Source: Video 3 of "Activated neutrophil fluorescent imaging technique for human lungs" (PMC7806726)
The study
The authors made a fluorescein-based probe, NAP, quenched at rest and designed to report neutrophil activation (uptake into the cell, phagosome pH, neutrophil elastase activity). They tested it on isolated human cells, then delivered microdoses by bronchoscope into the lungs of healthy volunteers, patients with bronchiectasis and ventilated intensive care patients.

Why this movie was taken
It is one of two example optical endomicroscopy sequences from the clinical study, of the kind that blinded observers scored for probe signal. The text does not say which participant group it comes from, or clearly whether it was recorded before or after NAP. A fibre passed through a bronchoscope images living distal lung (488 nm excitation). Single circular field; the grey-scale signal is false-coloured green to white. Green can be probe or natural autofluorescence, including from lung connective tissue. Acquired at 12 frames per second; no clock is printed, and playback speed is not stated. Scale bar 50 µm.

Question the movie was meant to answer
Can fluorescent signal from activated neutrophils be told apart from background autofluorescence in the human lung, and what does the signal look like?

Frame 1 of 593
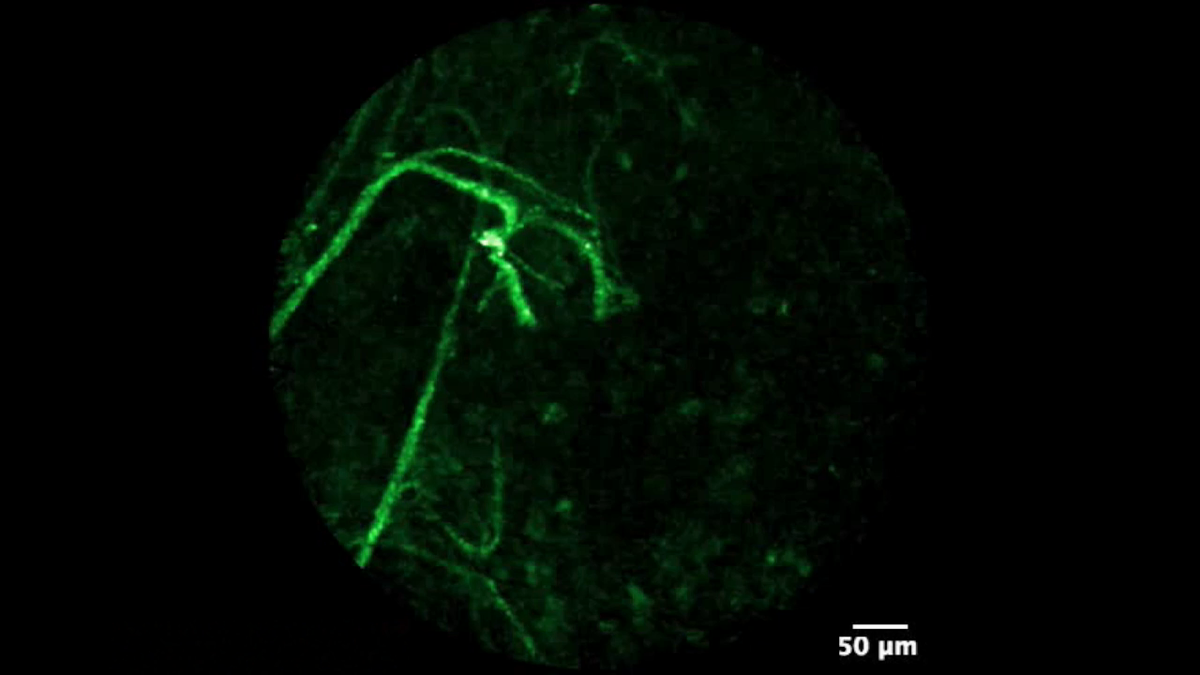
The distal lung is a foam of air sacs whose walls are held open by elastin and collagen, with elastin supplying the recoil that drives passive exhalation. In other work, elastin's cross-links fluoresce naturally under 488 nm light, so the scaffold glows without any probe. Neutrophils enter from the capillaries when the lung is inflamed or infected. Once activated, they engulf material, adjust phagosome pH and use neutrophil elastase, and NAP is designed to become fluorescent through those steps. The test is whether that cellular signal stands apart from the scaffold.

Here the scaffold dominates: thick strands, up to roughly 15 µm across and hundreds of micrometres long, bend and branch, with finer fibres looping beside them. They are probably elastin-rich bundles around alveolar openings or ducts, and the dark regions between them are probably air space or weakly fluorescent tissue. The brightest spot sits where strands meet, so it could be overlapping fibres as easily as a labelled cell. Away from the strands lie faint, blurred patches, some about 10 to 20 µm across. These could be neutrophils, naturally fluorescent macrophages or out-of-focus tissue. Nothing in this single frame establishes neutrophil activation.

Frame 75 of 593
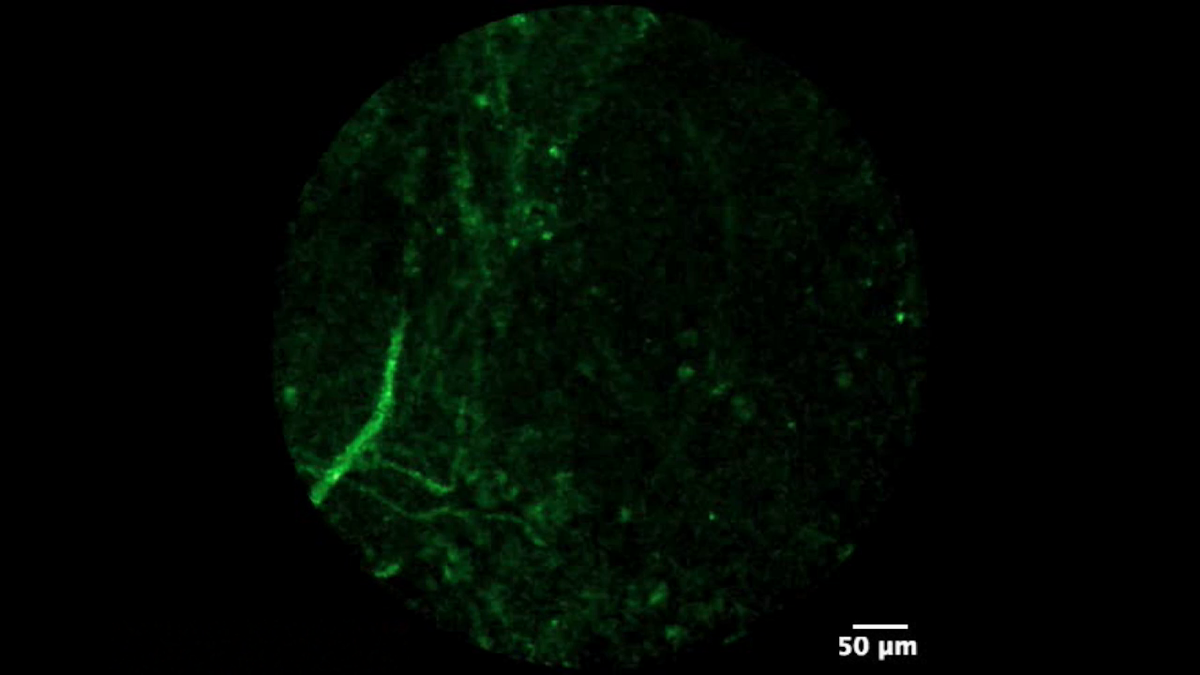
The lung's scaffold held nearly still for about half of this interval, then slid and folded against the fibre tip, bringing different tissue into view. Each image is shown twice, so at 12 images per second the main shift took roughly one second. Breathing or probe movement probably drove it; fibres could not remodel that fast. The remaining bundle is probably the lower part of the long straight strand, because a similar V-shaped fibre and a second fine fibre still lie beside it. The strand now bends, and the V looks shorter, as expected if the tissue lost tension, although tilting could produce the same view.

The bright junction travelled with its strands until it left view, so it belongs to the scaffold or sticks to it. Small spots, mostly about 5 to 10 µm across, now lie among hazy bands, and some persist between successive views, making random noise unlikely. Neutrophils, macrophages or fibre cross-sections all fit. Because they appeared as the tissue moved, their arrival does not show activation.

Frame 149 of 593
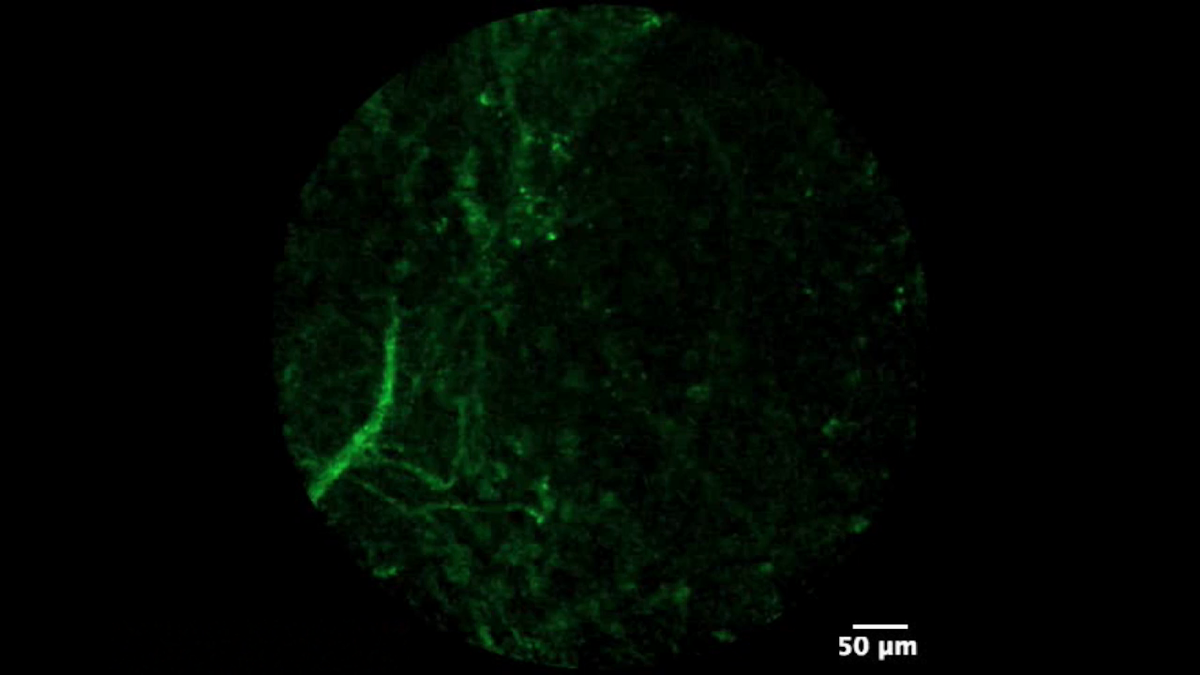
Loose, cell-sized material is probably drifting in the air-space fluid, while the scaffold beside it is held in place. Over these three seconds the thick strand and its fine branches barely shifted. Two spots, however, slid about 110 and 140 µm away from the strand, fast at first and then slowing; a third faded soon after setting off the same way, and another moved about 45 µm. Neighbouring spots moved less than about 25 µm. Travel averaging 35-45 µm/s is far too fast for crawling, since neutrophils in microfluidic channels average about 18 µm per minute (PMC2912851). The slowing drift after the earlier tissue slide suggests fluid or secretions dragged along and settling, although a layer sliding at another depth would look similar. Loose neutrophils, macrophages or debris remain possible, but fixed fibre cross-sections now fit poorly for the travelling spots.

The fine fibre's far end gradually acquired a bright hook, probably by folding or coming into focus; local probe activation cannot be excluded. A cluster of bright points stayed with the upper bands, so those points are probably attached to tissue.

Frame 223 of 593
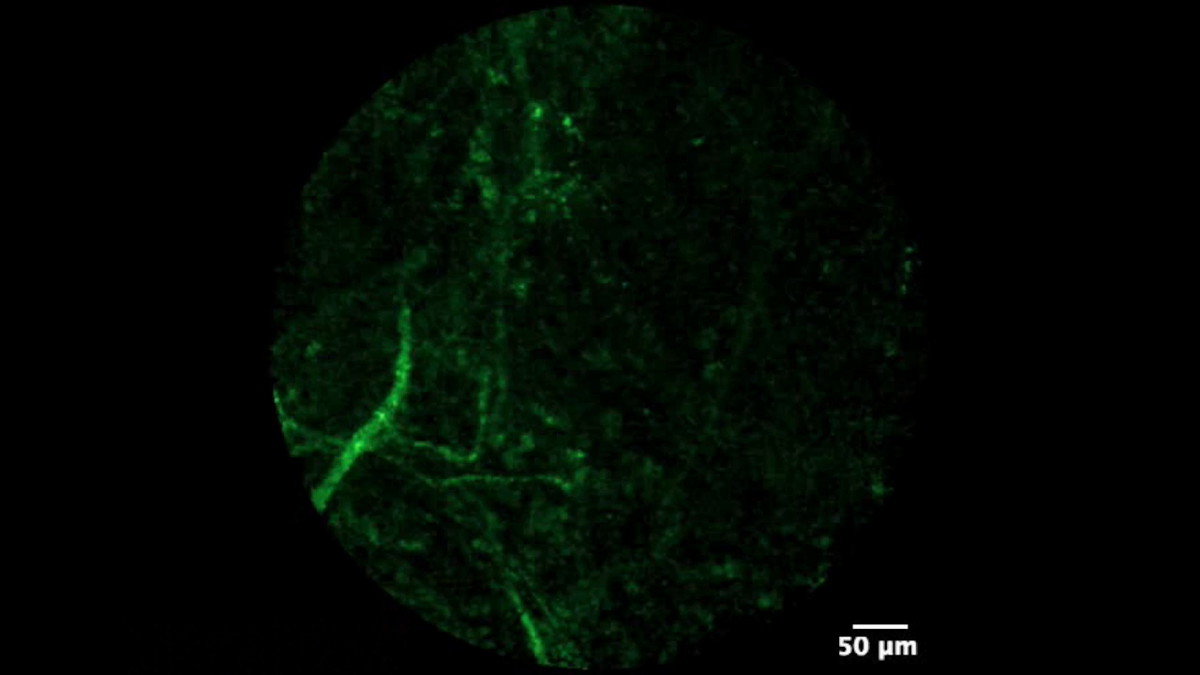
The lung scaffold stayed almost still against the fibre tip for nearly three seconds, then shifted as a linked sheet within the last quarter-second. The strand's bend, the V-shaped fibre and the upper cluster of points all moved roughly 25-40 µm in a similar direction, as expected for tissue tethered by connective fibres. A breath, a heartbeat or a nudge of the probe could each supply that force.

The shift exposed another bundle, probably the continuation of a short streak at the field edge earlier, and a branch crossing the main strand. The fine fibre now runs straighter and its bright hook has faded. That fits unfolding or a change of focus and weakens the case for local probe activation there.

The clustered points travelled with their bands, supporting attachment to tissue; two look brighter, probably through refocusing. No spot made a clear long glide like the earlier ones, so any fluid flow may have eased. Cell identity and activation remain unresolved.

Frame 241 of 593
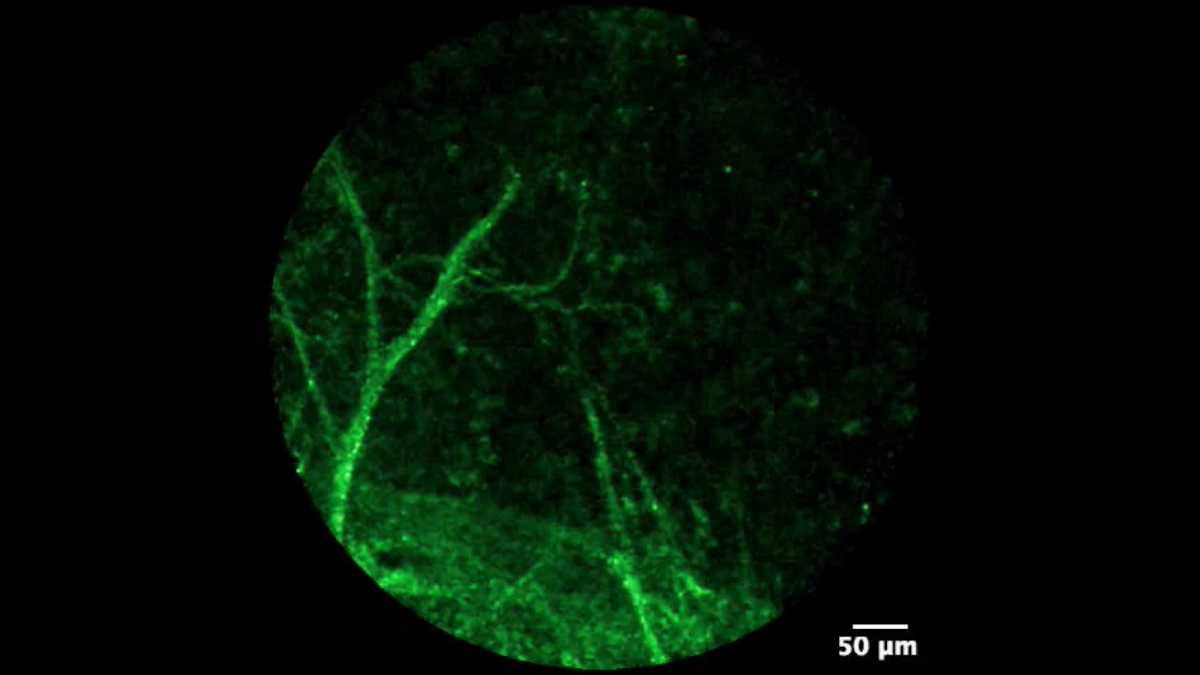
The lung tissue slides past the fibre tip and deforms as it goes. Over about 0.75 second the strand's branch point moved roughly 150 µm, while the bundle farther along moved nearer 190 µm and closed in on the V-shaped fibre. Unequal travel means tissue folding, compressing or tilting, most likely from breathing or pressure from the probe.

The slide shows how the network is built. The side bundle joins the thick strand in a Y, and further fibres fan out beside the lower bundle. The branch I described as crossing the strand now looks like a thin bridge between the Y's two arms. Such links would help spread load.

A broad, granular sheet also arrives with a clear edge that moves roughly with the nearby bundle. It is probably an airway, vessel or septal wall seen face-on, although probe held on a surface could look similar. Its continuous glow is not the cell-sized pattern expected from activated neutrophils, and the clustered points have mostly left view or faded, so neutrophil activation remains unproven.

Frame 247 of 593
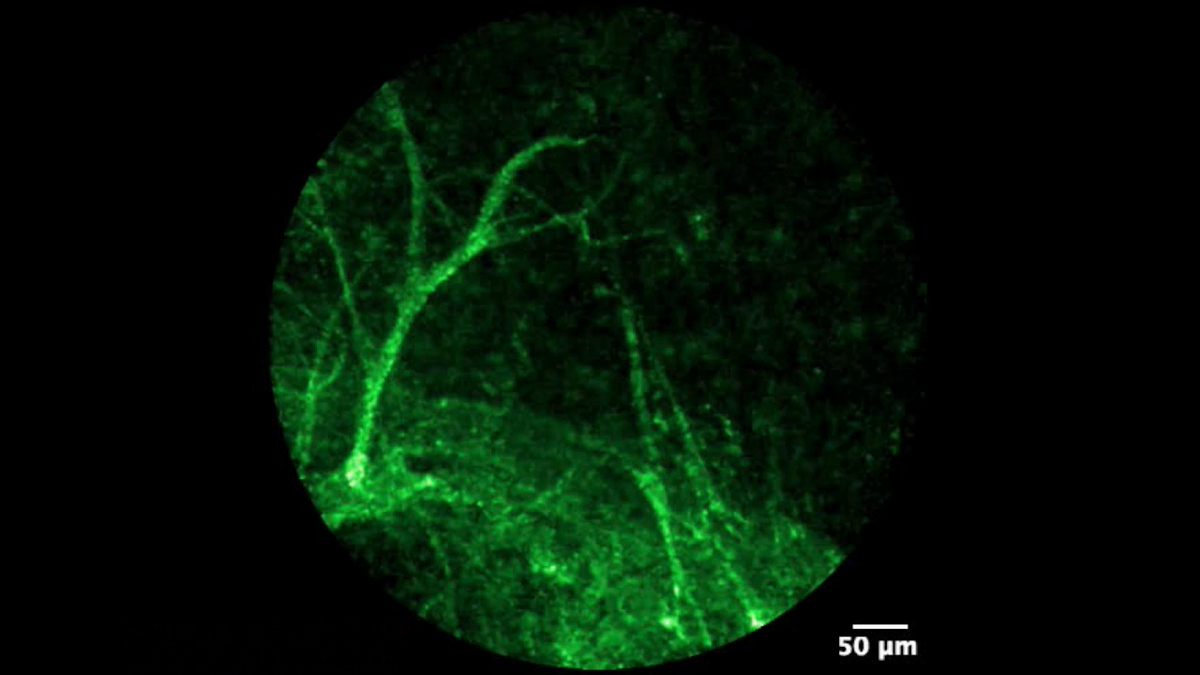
The lung scaffold keeps sliding as a linked network, now buckling locally instead of compressing throughout. In about a quarter of a second the Y junction, lower bundle and dark gap in the sheet all travelled roughly 75-85 µm in nearly the same direction. The thick arm of the Y lagged at its tip and bent into an arch without clearly lengthening, while a fine fibre beside it kinked. Slack or compressed fibres would do this, though a change of focal plane could contribute.

The sheet now shows wispy strands and a dark gap about 30 µm long that moves with it. That favours a fibre-laced wall seen face-on over a film on the probe.

The slide also brings in the strand's foot, which ends in a bright knob roughly 20-30 µm across where it meets a ridge. This is probably a fibre junction or a strand turning end-on, but attached labelled cells would fit too. It was bright as it entered view, so its appearance does not show activation.

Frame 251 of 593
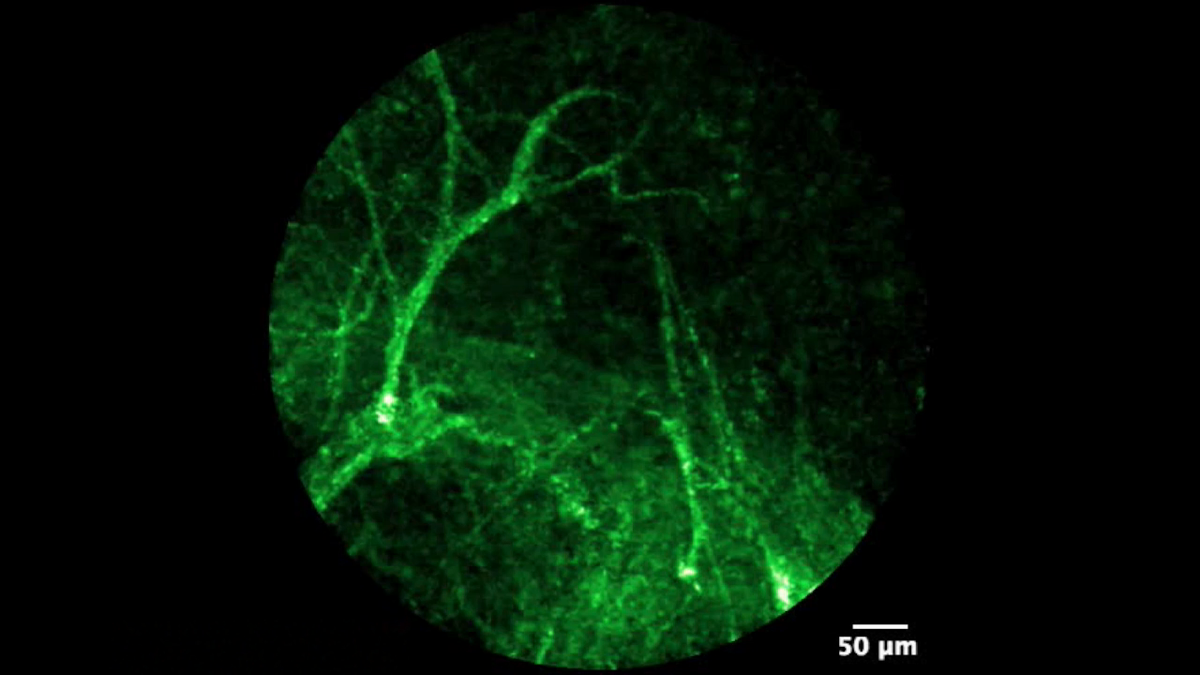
The lung scaffold keeps sliding past the fibre tip, now more nearly as one piece. In about a sixth of a second the Y junction and the strand's bright foot moved roughly 60 µm and the lower bundle about 50-60 µm in a similar direction, so a small amount of folding or tilting continues.

The slide brings out a ridge at the strand's foot, with a dark hollow beneath it and a beaded extension curving away. This is probably the rim of an air space, with the strand anchored into it.

The foot now resolves into a few bright points, roughly 8-10 µm each. That size would suit neutrophils, but fibres turning end-on would also look punctate, and sharper focus could explain the extra brightness. Two fibres on the other side also end in bright patches where they meet the sheet. This repeated pattern favours attachment sites over activated cells, without excluding cells lodged there.

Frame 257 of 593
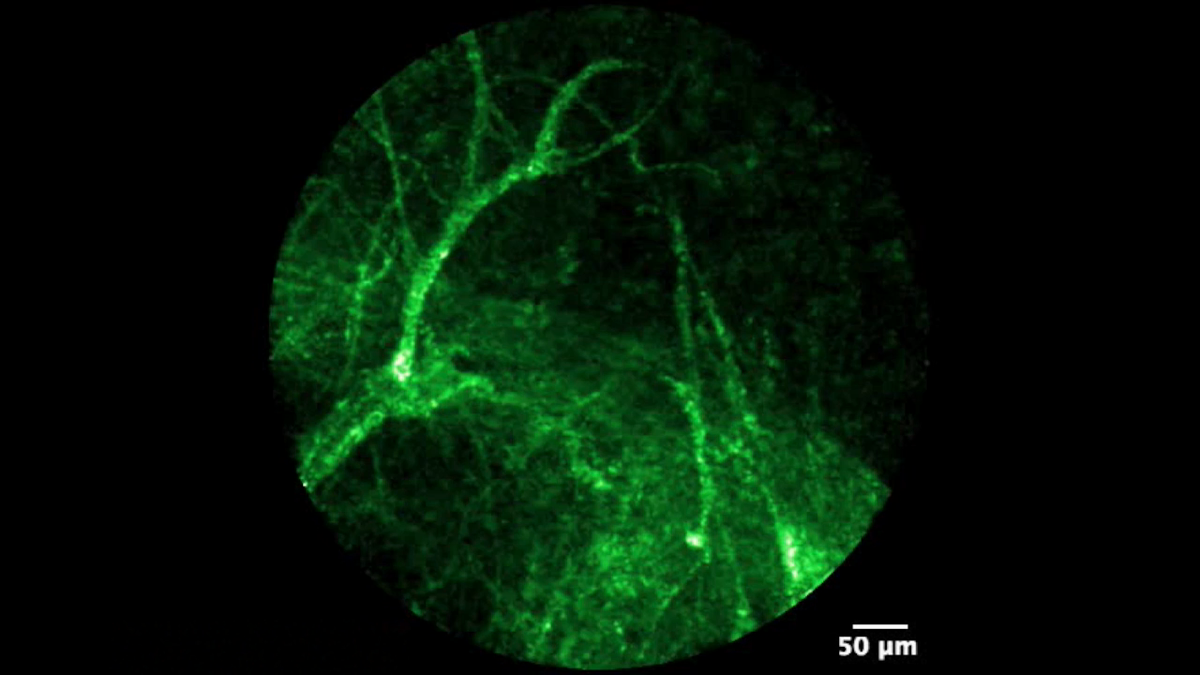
The lung scaffold is still sliding past the fibre tip, but more slowly. In about a quarter of a second the strand's foot and the Y junction each moved roughly 40 µm, less than half the previous pace, as might happen as a pull eases or probe pressure settles. The foot is edging slightly toward the junction, so slight folding or tilting continues.

The anchorage is clearer: the strand spreads into a granular web, and the ridge beyond shows two bright edges, probably a flattened elastic band or the wall of a small vessel. The separate points in the foot merged into one patch, then a mottled cap. That instability weakens their reading as individual neutrophils and favours densely packed fibres, though adherent cells remain possible.

On the other side, I should correct one "fibre end": the fibre continues past a compact knob about 15 µm across. The knob travels with it, so it could be an attached neutrophil, a macrophage or a fibre seen end-on; activation remains unproven.

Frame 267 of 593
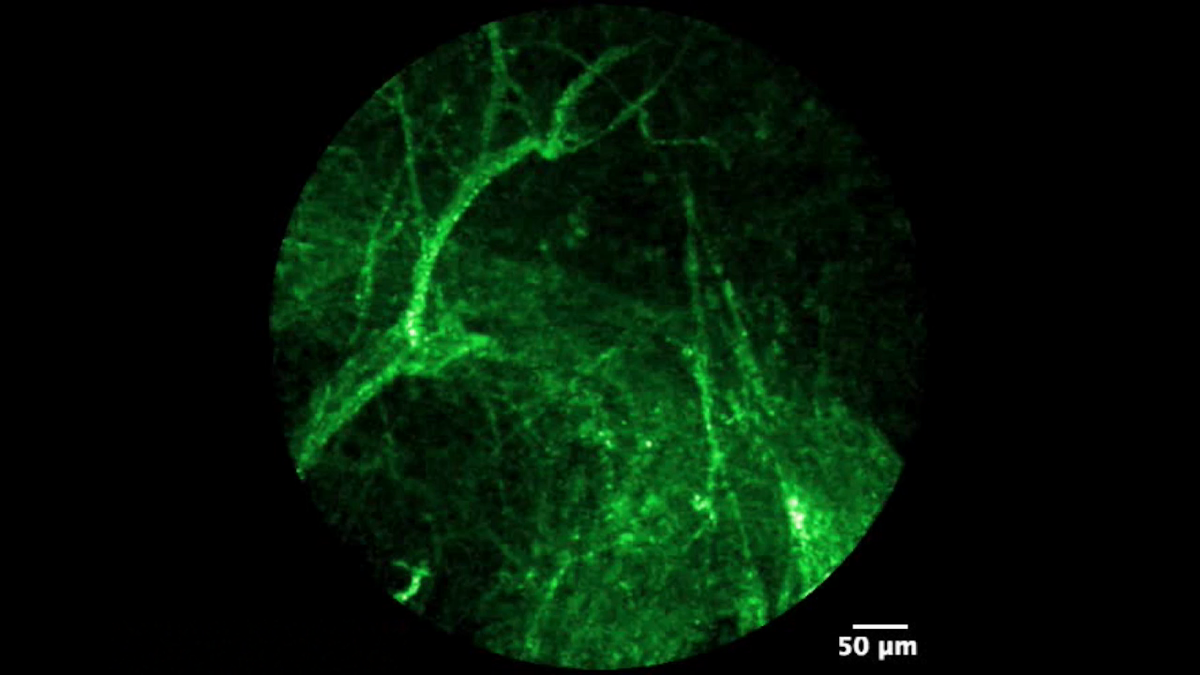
The lung scaffold slowed without stopping, then sped up again in the same direction within this 0.4 second. Renewed pull from breathing, a heartbeat or probe pressure probably drove it. The strand's foot moved nearly 40 µm and the Y junction about 30 µm, but the next branch point, where the fine looped fibre leaves the strand, moved only about 24 µm. The strand was therefore pushed toward its far end, where it bent into a sharper kink at that branch point, and the granular web at the foot narrowed, as slack, flexible tissue would if it folded or tilted.

The foot's bright cap dimmed into a beaded line, and the compact knob on the other fibre broke up into smaller points. Such rapid changes favour refocusing or turning over a change in activation.

A bright, forked body roughly 35 µm across entered near the hollow, drifting roughly with the tissue. It is too large and irregular for one typical neutrophil; a folded fibre, clustered cells or debris all fit.

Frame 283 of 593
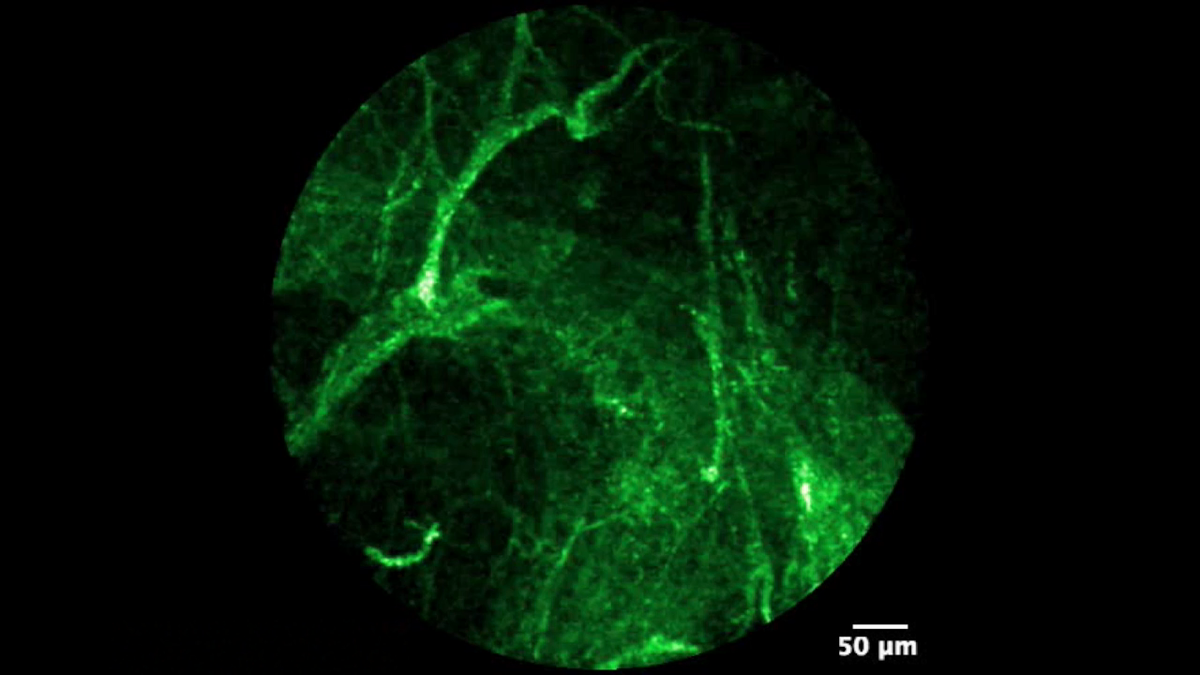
The lung scaffold slides most of the remaining distance in about a third of a second, then slows to small shifts, probably as the breathing or probe force eases. The strand's foot and Y junction each moved roughly 35 µm, and the gap between them hardly changed, so the strand was carried and slightly rotated instead of being compressed much further.

With more of it in view, the forked body proves to be the end of a curved, cord-like structure at least 70 µm long, which corrects my suggestion of a compact body. A curled fibre now fits better than a single cell, though a mucus strand or row of cells could look similar.

The strand's foot regained its bright cap, and the points on the other fibre drew back into one compact knob. Because both had dispersed moments earlier, this reversal favours refocusing or tilting over activation, which elsewhere involves phagosome changes over minutes. Labelled cells could still be attached there, but their activation remains unproven.

